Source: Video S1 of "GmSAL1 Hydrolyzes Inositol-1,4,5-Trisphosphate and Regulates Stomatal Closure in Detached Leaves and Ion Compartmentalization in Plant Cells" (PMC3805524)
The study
The authors clone GmSAL1, a soybean relative of the Arabidopsis inositol polyphosphatase gene AtSAL1, test the protein's enzyme activity, and express the gene in Arabidopsis plants and in cultured tobacco BY-2 cells to ask what it does in hormone and stress responses.

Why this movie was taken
To follow living cells through salt treatment in real time. Left: untransformed wild type BY-2 cells (label "Wildtype"). Right: transgenic BY-2 cells expressing GmSAL1 (label "GmSAL1"). Top row: differential interference contrast (grey). Bottom row: Sodium Green, a sodium indicator dye (green, brighter when sodium rises), used by the authors to follow sodium in the vacuole. Three-day-old cells were loaded with 10 µM dye for 30 min, then given 200 mM NaCl. Confocal images were taken every 10 s for about 50 min; the first reading was about 20 s after NaCl. Whether the movie includes frames from before NaCl is not stated. No clock or scale bar is visible in the frames checked.

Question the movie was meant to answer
How do protoplast size and the Sodium Green signal behave over time under salt in each cell line, and do the two lines differ?

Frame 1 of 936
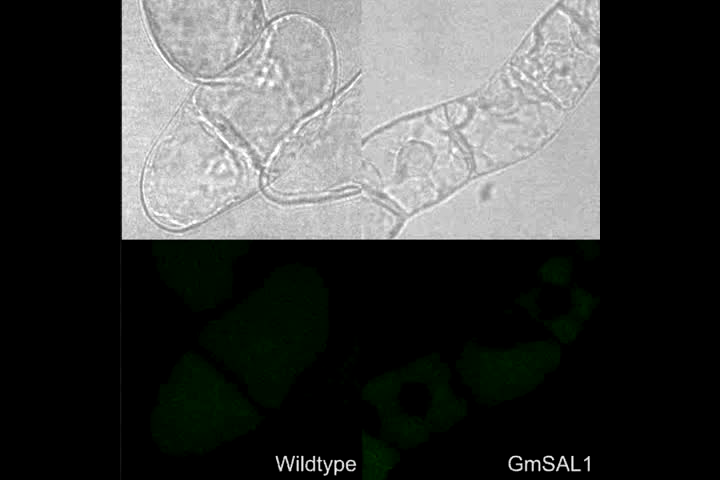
Tobacco BY-2 cells are walled cells in short files, each with a plasma membrane around a thin layer of cytoplasm and a large vacuole. Vacuolar solutes draw in water, and the resulting turgor presses the protoplast against the wall. Adding 200 mM NaCl should pull water out while sodium leaks in through cation channels. In other plant cells, Na+/H+ exchangers powered by proton pumps move some of that sodium into the vacuole, protecting cytosolic enzymes and helping to recover water. SAL1-type phosphatases remove phosphate from inositol polyphosphates and from the nucleotide PAP, so extra GmSAL1 could alter stress signalling upstream of this transport; the movie tests the outcome, not that link.

Most of each protoplast still fills its wall, but water loss has probably begun. In GmSAL1, the middle protoplast already curves away from one end of the cross-wall it shares with the lower cell, leaving a semicircular pocket. In wild type, a thin line crosses the free end of the lower cell, probably the edge of a retracting protoplast. So this frame probably follows the salt; in other tobacco cells plasmolysis starts 30–60 s after the osmoticum arrives, preferentially at cell corners [PMC1190192]. Sodium Green is faint and about equal in the lower wild-type and middle GmSAL1 cells, consistent with low sodium, although dye loading also affects brightness. The signal occupies broad vacuole-like areas. In two GmSAL1 cells it surrounds a dark round body, which in the lower one matches a rounded outline in DIC, probably the nucleus with its cytoplasm, held among vacuolar lobes by strands.

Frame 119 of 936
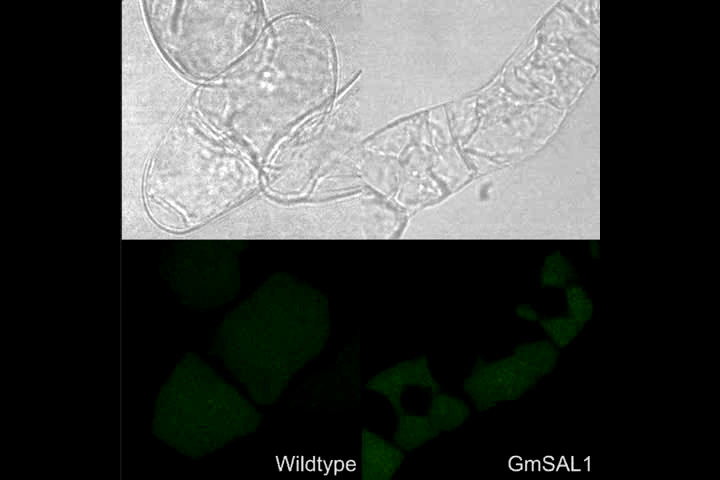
Water is leaving the cells of both lines and plasmolysis spreads. In GmSAL1, the middle and lower protoplasts peel away on both sides of their shared cross-wall, first as facing rounded pockets and then as wide gaps. This is concave plasmolysis, in which the membrane bows inward between sites that still hold to the wall. The middle protoplast also leaves its lower side, and the sodium-reporting vacuole sections of both cells shrink by about a quarter in 6 minutes. In the lower wild-type cell, the protoplast draws off the rounded free end and flattens into a straight edge. Its vacuole section barely shrinks, whereas that of its larger neighbour loses about 17%. The walls keep their shape, so salt solution probably passes through them and fills the gaps.

Sodium Green rises by roughly half to two thirds in the two main wild-type vacuoles and nearly doubles in the middle and lower GmSAL1 cells. Sodium entry and vacuolar loading would explain this, but water loss also concentrates the dye and any sodium already there, especially in GmSAL1, which shrinks more. Neither line shows volume recovery yet.

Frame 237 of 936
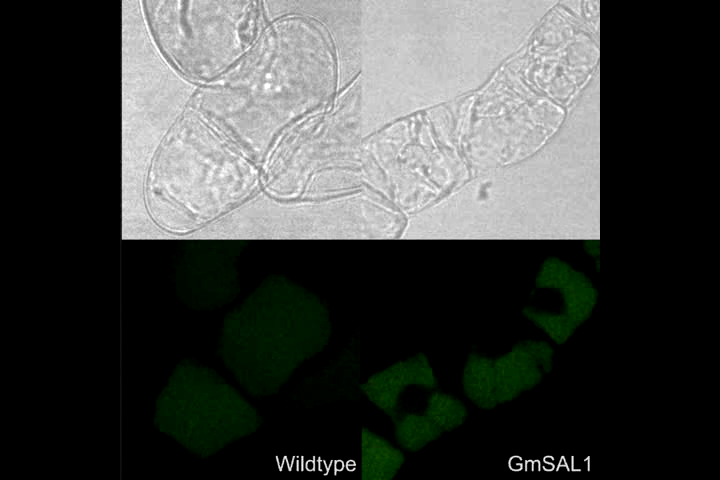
The two lines now part ways. The wild-type cells keep losing water: over about 6 minutes the sodium-reporting vacuole sections of the lower cell and its larger neighbour each shrink by roughly a tenth. The lower vacuole draws back from its pointed corner beside the cross-wall while the straight, retracted end of the protoplast stays almost in place. The GmSAL1 vacuoles stop shrinking early in the interval and then begin to expand, with sections growing about 8% in the middle cell and 14% in the lower one. That is an early sign of water re-entry, though the vacuole could also be moving through the optical section.

In GmSAL1, Sodium Green rises by about a quarter to 40%, mostly in the first half of the interval, while wild type gains little. Because the GmSAL1 vacuoles are no longer shrinking, concentration of the dye cannot readily explain this rise. Sodium loading fits better, though further dye uptake or focus could contribute. In the uppermost GmSAL1 cell, separate vacuolar lobes become a continuous crescent around the dark, probably nuclear, region; they may be joining or swelling, or moving through the section as strands rearrange.

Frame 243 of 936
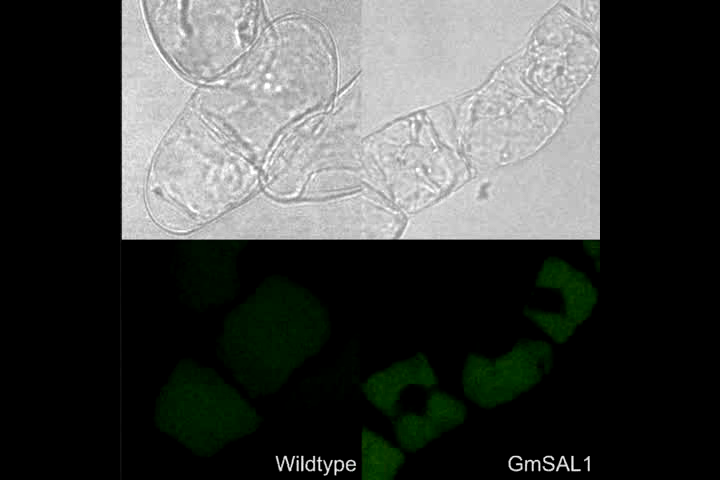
Water balance barely changes here: the lower wild-type protoplast keeps its straight, retracted end, and its neighbour's curved margin stays at the same distance from the wall. If the movie covers the whole 50 minutes, this interval lasts only about 20 s, so a steady outline fits slow water exchange but cannot show that osmotic balance has been reached. Sodium Green shows no clear rise in either line, and GmSAL1 stays brighter, so any sodium loading is too slow to detect here.

The cell interior is more active. In the middle GmSAL1 cell, the dark partition between two vacuolar lobes fades while their combined outline hardly changes, and the strand pattern in DIC shifts. A thin cytoplasmic strand has probably moved out of the optical section, although lobe fusion or a slight focus change could look the same. In plant cells such strands are typically remodelled by actin and myosin, so this rearrangement need not involve swelling or sodium uptake.

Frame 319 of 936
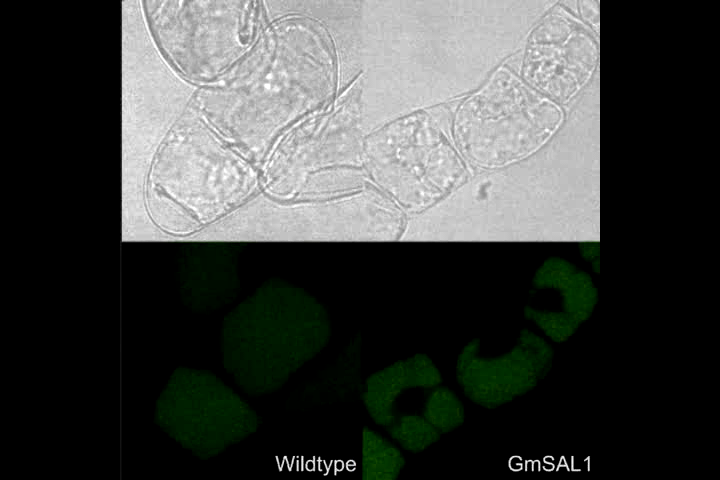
Volume recovery becomes clear in the GmSAL1 cells. The middle protoplast changes from a ragged, indented outline to a smooth, rounded one, advancing toward its end wall and upper corner, mostly in the first half of the interval and more slowly after. Its sodium-reporting vacuole section grows by about 12%, extending horns around the dark, probably nuclear, region, and that of the lower cell grows by about 17% as its lobes bulge. The uppermost protoplast also rounds out. Solute loading of the vacuole, perhaps including sodium, would draw water back in. Sodium Green holds roughly steady, but incoming water would dilute dye and sodium, so steady brightness does not exclude uptake. Rounding without added volume, as in convex plasmolysis, or a focus shift could contribute, but neither readily explains growth in two neighbouring vacuoles together.

The wild-type cells show no such recovery: the lower protoplast keeps its straight, retracted end, its vacuole section shrinks by a further 5% or so, chiefly at the corner beside the cross-wall, and its dye signal stays dimmer than in GmSAL1.

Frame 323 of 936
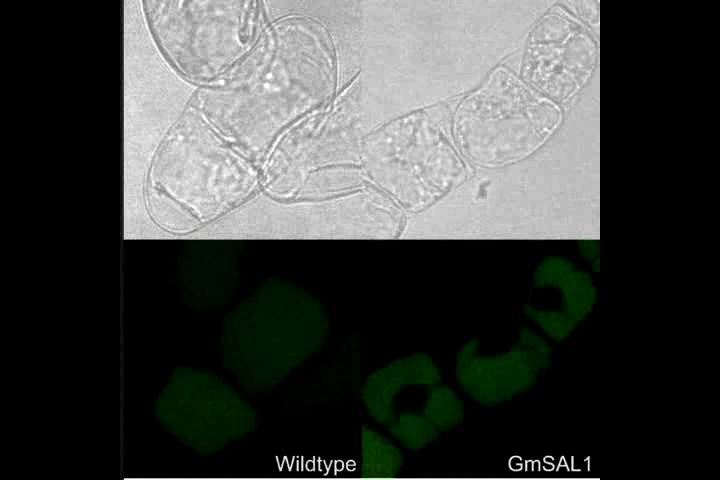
Neither line measurably changes its water balance or sodium signal here. If the movie spans the full 50 minutes, only about 13 s pass, roughly one scan, and protoplast volume has been changing over minutes. The lower wild-type protoplast keeps its straight, retracted end, so there is still no sign of water re-entering it. The middle GmSAL1 protoplast keeps its smooth, rounded outline, and its sodium-reporting vacuole still curves around the dark, probably nuclear, region. The rounding is therefore not a momentary fluctuation, but its persistence cannot separate real volume recovery from a relaxed shape at constant volume.

Sodium Green stays brighter in GmSAL1 than in wild type, with no clear rise in either. The slight changes in brightness and position affect both lines and the surrounding medium together, so they reflect the recording rather than sodium transport or swelling.

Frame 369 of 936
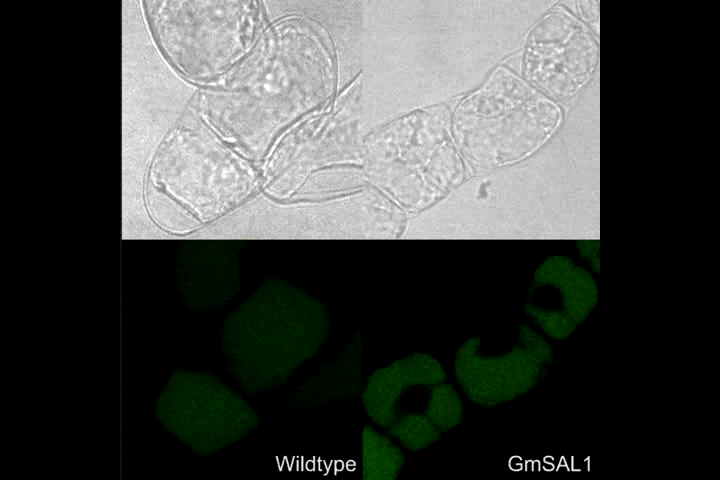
The lower wild-type protoplast is still detaching and losing water. Beside the cross-wall with its neighbour, a new curved margin becomes visible at the upper corner by about midway through the interval, then holds. Its vacuole had already been drawing back from this corner over the preceding minutes and retreats only slightly more now, so the margin probably completes a gradual withdrawal rather than marking a sudden release. The opposite, already retracted end stays put. Local differences in membrane–wall attachment could explain why one corner gives way while the rest holds.

The GmSAL1 cells move the other way. The middle and lower vacuole sections each grow by about 7–8%, and the middle protoplast closes on the cross-wall, so water is probably still re-entering. In the lower cell, the upper vacuolar lobe extends around the dark, probably nuclear, region, and strands between lobes become distinct.

Sodium Green rises by 12–18% in the main cells of both lines. Water loss could concentrate the dye in wild type, but the GmSAL1 vacuoles brighten while expanding, which fits sodium loading better. A rise shared by both lines could also include a change in the recording.

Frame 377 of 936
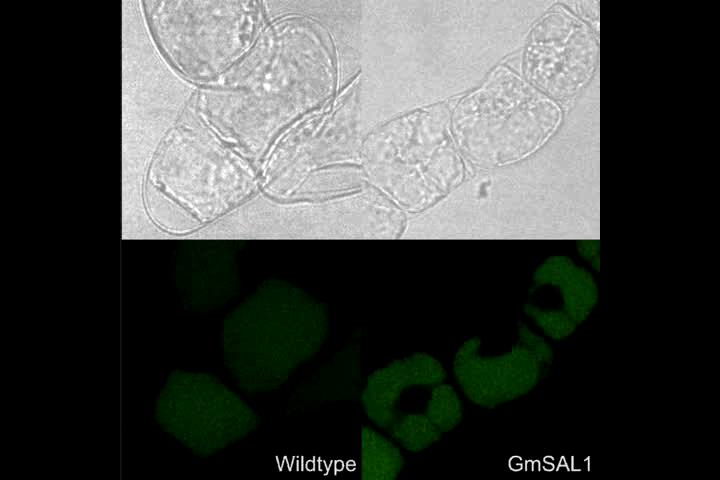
The cytoplasm is rearranging faster than either line is exchanging water. In the uppermost GmSAL1 cell, a thin dark partition now cuts across the lower arm of the vacuolar crescent. It becomes clear late in the interval, while the vacuole's outer outline barely moves and the strand pattern in DIC shifts. A cytoplasmic strand has probably swung into the optical section, driven by actin and myosin as in other plant cells; a slight focus change could also reveal it. Because these lobes can look joined and then divided, their earlier merging into a crescent need not have been fusion or swelling.

If the movie spans the full 50 minutes, only about 26 s pass, and volume holds in both lines. The lower wild-type protoplast keeps its retracted end and newly freed corner, so that detachment neither spreads nor reverses. The GmSAL1 protoplasts stay rounded. Sodium Green remains brighter there without a clear rise, so net sodium loading is not detectable over this interval.

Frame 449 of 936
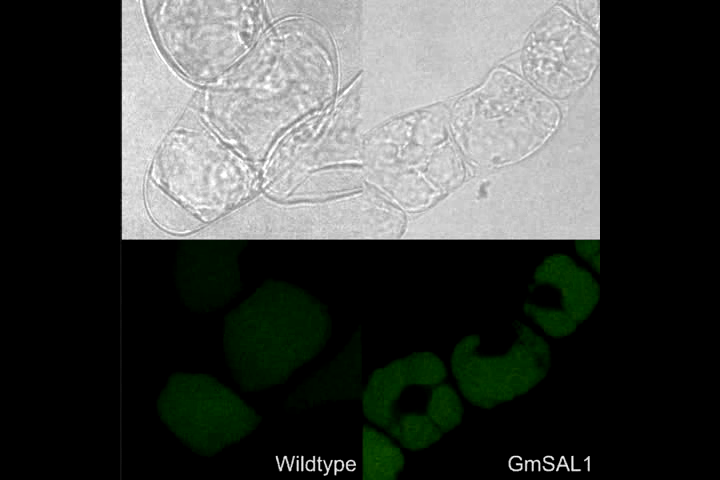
Water continues to leave the wild-type cells and to enter the GmSAL1 cells, over nearly 4 minutes. In the lower wild-type cell, the sodium-reporting vacuole section shrinks by about 5%, and the margin freed near the cross-wall becomes a cleaner curve. The retracted free end stays in place but loses a ragged thickening at one corner, so membrane and cytoplasm left there have probably been smoothed out by membrane tension. The larger neighbour shrinks by about 3%.

In GmSAL1, the middle cell's vacuole section grows by about 8% and the lower cell's by about 4%, so the recovery continues, though more slowly in the lower cell. The partition across the uppermost vacuole's lower arm fades, supporting a mobile cytoplasmic strand over lasting division of the vacuole. In the middle cell, one vacuolar horn thins and dims as the granular cytoplasm beside it rearranges, perhaps because it shifts through the optical section. Sodium Green gains about 6% in the main wild-type cells, about what their shrinkage could produce, and slips slightly in the two swelling GmSAL1 cells, where incoming water would dilute the dye. It stays brighter in GmSAL1, and continued sodium loading is not resolved.

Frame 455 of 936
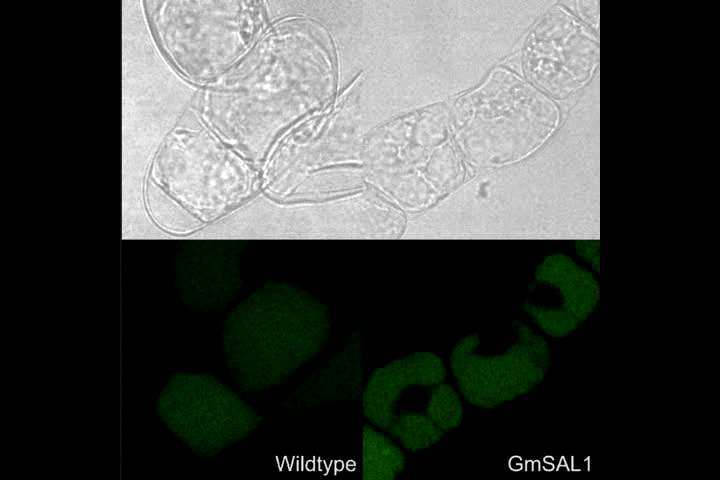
Neither line exchanges a measurable amount of water here, which is expected if the movie spans the full 50 minutes and only about 19 s pass. The lower wild-type protoplast keeps both its retracted free end and the detached margin near the cross-wall, and the GmSAL1 protoplasts keep their rounded outlines. Sodium Green stays brighter in GmSAL1 without a sustained rise in either line, so any net sodium loading is too slow to resolve.

The cytoplasm remains mobile in GmSAL1. In the middle cell, granules beside the dark, probably nuclear, region rearrange, and the vacuolar horn that had thinned and dimmed becomes somewhat more distinct as a dark patch near its base fades. Such a quick partial return suggests that cytoplasm or organelles are moving through the optical section, probably by actin–myosin streaming, rather than that the vacuole lost and regained sodium or water. A small focus shift could contribute. This movement also suggests that these cells are still metabolically active under salt.

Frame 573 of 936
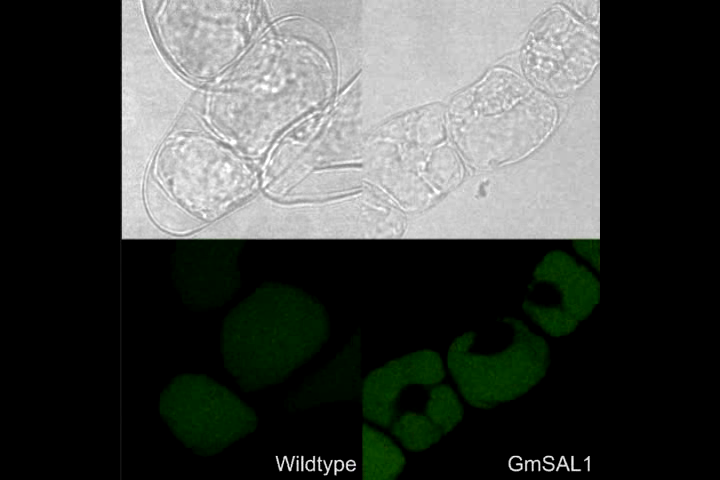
The wild-type protoplasts are rounding up within their walls, the usual move from angular to convex plasmolysis as wall attachments let go and membrane tension smooths the surface. In the lower cell, the margin near the cross-wall gradually becomes a smooth arc and the corners of the retracted end soften. Its sodium-reporting vacuole loses its angles and its section shrinks by about 5%, so this is rounding with a little more water loss, not refilling. The larger neighbour's curved margin stands more clearly off its outer wall, but its vacuole section no longer shrinks, so that cell may be near osmotic balance.

In GmSAL1, the middle protoplast edges toward the lower cell while its opposite end holds, and its vacuolar horns thicken and close further around the granular, probably nuclear, cytoplasm. Its vacuole section grows by about 8% and the lower cell's by 2–3%, so slow water re-entry probably continues, though movement through the optical section could contribute. Because wild type rounds while shrinking and GmSAL1 rounds while growing, size separates the lines better than shape. Sodium Green stays brighter in GmSAL1 without a clear net rise in either line, leaving further sodium loading unresolved.

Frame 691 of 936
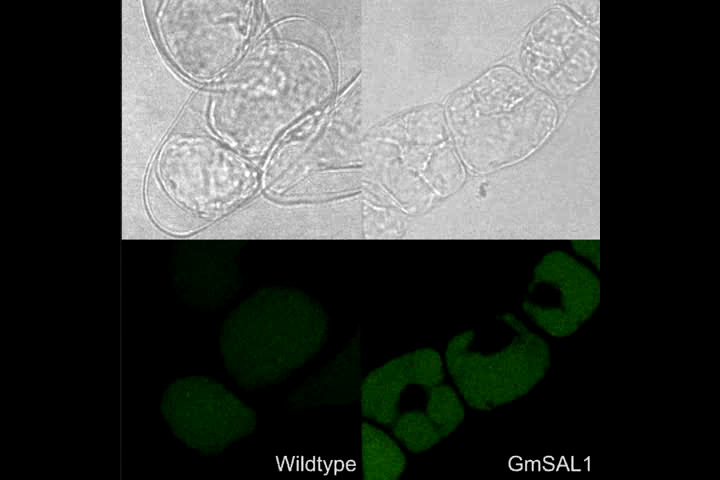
The GmSAL1 protoplasts give further strong evidence of water re-entry. The middle protoplast gradually pushes into the corner beside the lower cell, and its margin becomes squarer as it meets the wall again. Its vacuole section grows by about 5% and that of the lower cell by about 8%. Relaxation at constant volume should keep a protoplast round, so refilling (deplasmolysis) fits better, although this is one optical section. Solute uptake or synthesis, possibly including vacuolar sodium, would draw this water in.

The wild-type cells do the opposite. The lower protoplast's straight retracted end bows into a smooth arc, mostly in the first half of the interval, while its vacuole section shrinks by about 4%. That is continued convex plasmolysis without refilling.

Sodium Green now moves in opposite directions. It fades by about 5% in the two main wild-type cells, which bleaching, dye loss or focus could explain, so this does not show sodium leaving. In GmSAL1 it rises by 4–17%, depending on the cell, although swelling should dilute the dye. That fits continued sodium loading, but focus and dye changes could still contribute.

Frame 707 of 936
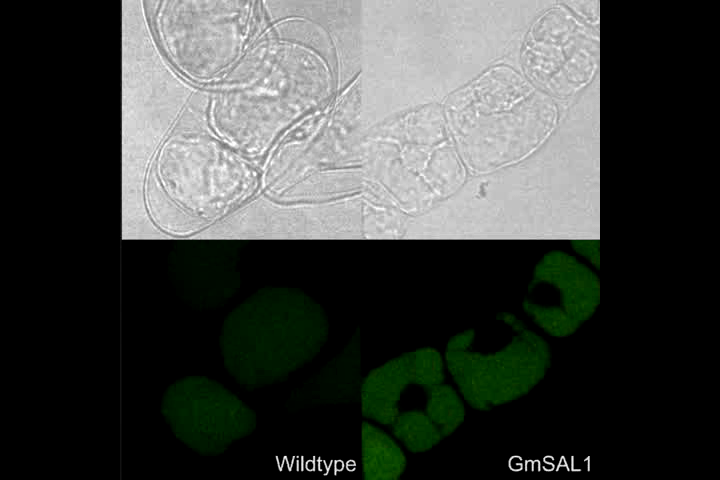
Cytoplasm is moving within both lines while protoplast volume holds; if the movie spans the full 50 minutes, only about 51 s pass. In the middle GmSAL1 cell, granules beside the dark, probably nuclear, region rearrange and the adjacent vacuolar horn narrows and becomes patchy, while the vacuole's main outline stays put. Cytoplasm or organelles have probably moved across the horn by actin–myosin streaming, though a slight focus change could contribute; local sodium loss is unlikely. Granules also shift in the larger wild-type protoplast, so such motility does not distinguish the lines.

The middle GmSAL1 protoplast keeps its squared corner beside the lower cell, so its apparent refilling persists but does not measurably advance. The lower wild-type protoplast keeps its rounded, retracted end without refilling. Sodium Green stays brighter in GmSAL1 with no sustained change in either line, so net sodium loading is not resolved here.

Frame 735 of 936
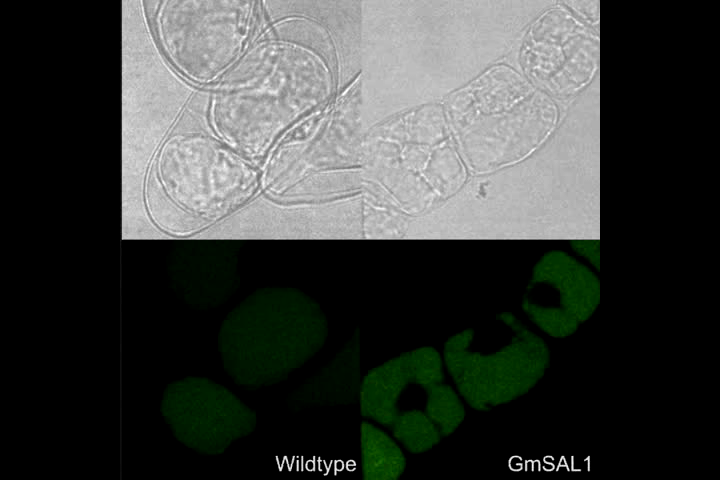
Water balance in both lines now holds on this timescale. If the movie spans the full 50 minutes, this interval lasts about 90 s. The lower GmSAL1 protoplast's corner and the middle cell's vacuole edge very slightly toward their shared cross-wall, but neither vacuole section grows measurably, so this does not establish further refilling; a small shift in position or focus could produce it.

The middle cell's patchy vacuolar horn becomes continuous again early in the interval, while the granular cytoplasm beside it keeps rearranging. This quick recovery supports cytoplasm passing through the section rather than local sodium loss.

The lower wild-type protoplast stays rounded and retracted without refilling, although granules in its larger neighbour continue to rearrange. Sodium Green remains brighter in GmSAL1. Both lines gain only a few percent, too little to separate sodium entry from fluctuations in the recording.

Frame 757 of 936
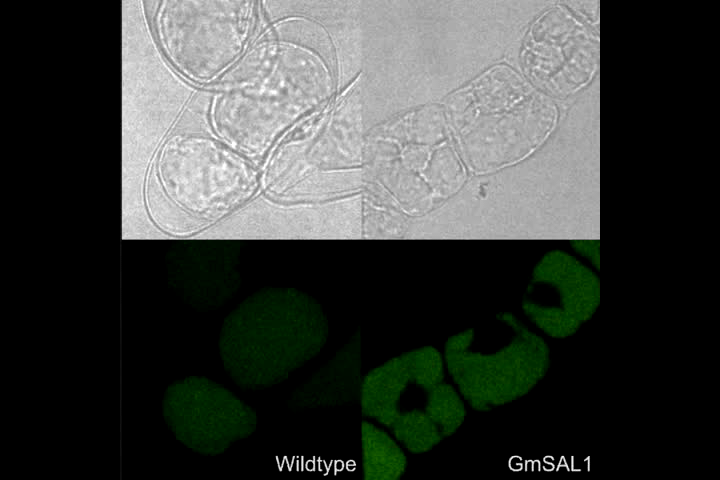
Cytoplasmic movement again outpaces water exchange. If the movie spans the full 50 minutes, this interval lasts about 70 s. In the middle GmSAL1 cell, granules and strands along the vacuole's edge near the probable nucleus keep rearranging, and the vacuolar horn becomes ragged again. Its repeated breaking and rejoining fits cytoplasm streaming through the optical section, probably driven by actin and myosin, better than sodium loss.

The GmSAL1 protoplasts keep their recovered shape but make no measurable further advance toward their shared cross-wall, so refilling has probably slowed to near a standstill.

The lower wild-type protoplast stays rounded and detached. In the wild-type cell beside it, the angled inner margin changes and its junction with a straight line retreats gradually, perhaps as a remaining membrane–wall attachment yields, though focus could contribute. Sodium Green stays brighter in GmSAL1, with no sustained change in either line.

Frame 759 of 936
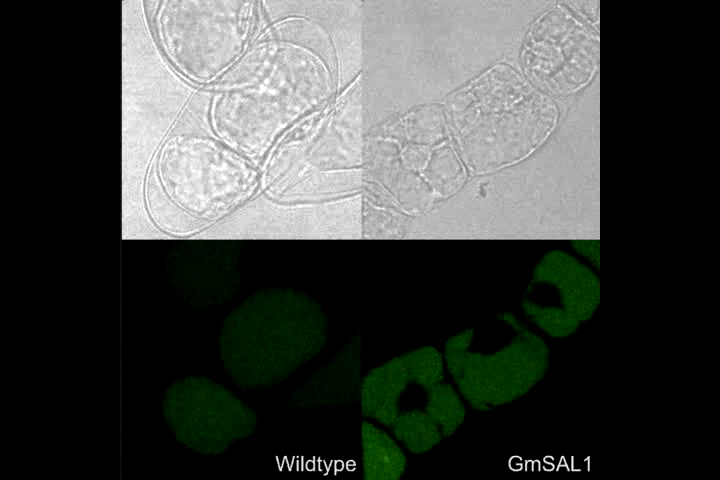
Neither line visibly changes its water balance or sodium signal here. If the movie spans the full 50 minutes, only about 6 s pass, less than one 10 s scan interval, whereas the protoplasts have been changing volume over minutes. The lower wild-type protoplast stays rounded and detached from its free end wall. The GmSAL1 protoplasts keep their fuller shape, and the middle cell's ragged vacuolar horn still borders the probable nuclear region.

The wild-type cytoplasm looks grainier and brighter in DIC, but the medium around it brightens too, so this is not evidence of faster streaming or a change in cell contents. The angled inner margin in the neighbouring wild-type cell does not clearly retreat further, so any release of wall attachment there is not resolved over this interval. Sodium Green stays brighter in GmSAL1 without a clear rise in either line, leaving net sodium loading undetectable on this timescale.

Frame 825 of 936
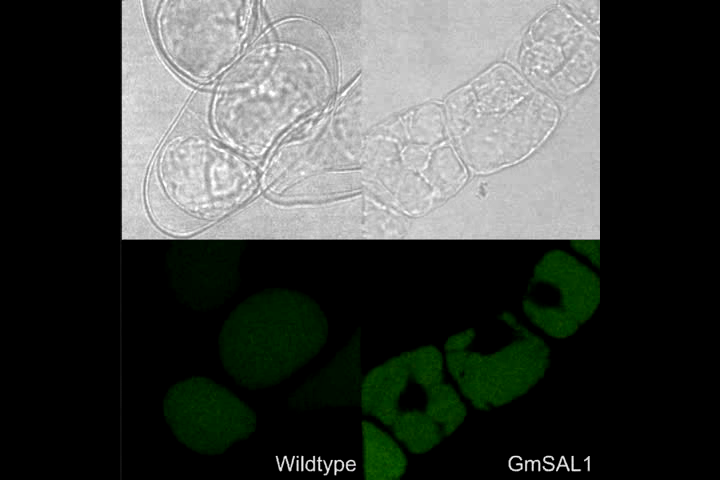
Cytoplasm keeps rearranging in both lines while protoplast volume changes little over an interval of about 3.5 minutes, if the movie spans the full 50. In the lower GmSAL1 cell, the dark, probably nuclear, region extends between the upper vacuolar lobes. In the middle cell, a sharper strand comes to border the granular cytoplasm and one vacuolar horn is nearly pinched off. A bent strand also appears midway through the interval in the lower wild-type protoplast and stays. Cytoplasmic streaming, probably actin–myosin driven, explains these changes, with a possible focus contribution.

Wild type continues convex plasmolysis in shape, but no longer shrinks: the lower vacuole's edge smooths, and its neighbour's angled inner margin gradually relaxes into a curve, supporting release of a wall attachment. Neither cell refills. The GmSAL1 protoplasts meet their shared cross-wall with slightly crisper corners, so recovery persists, but their vacuole sections do not grow further.

Sodium Green edges up by 3–6% in the two main wild-type vacuoles and hardly changes in most GmSAL1 vacuoles, which stay brighter. With wild-type volume steady, concentration by water loss does not explain that small gain, but slow sodium entry cannot be told from drift in the recording.

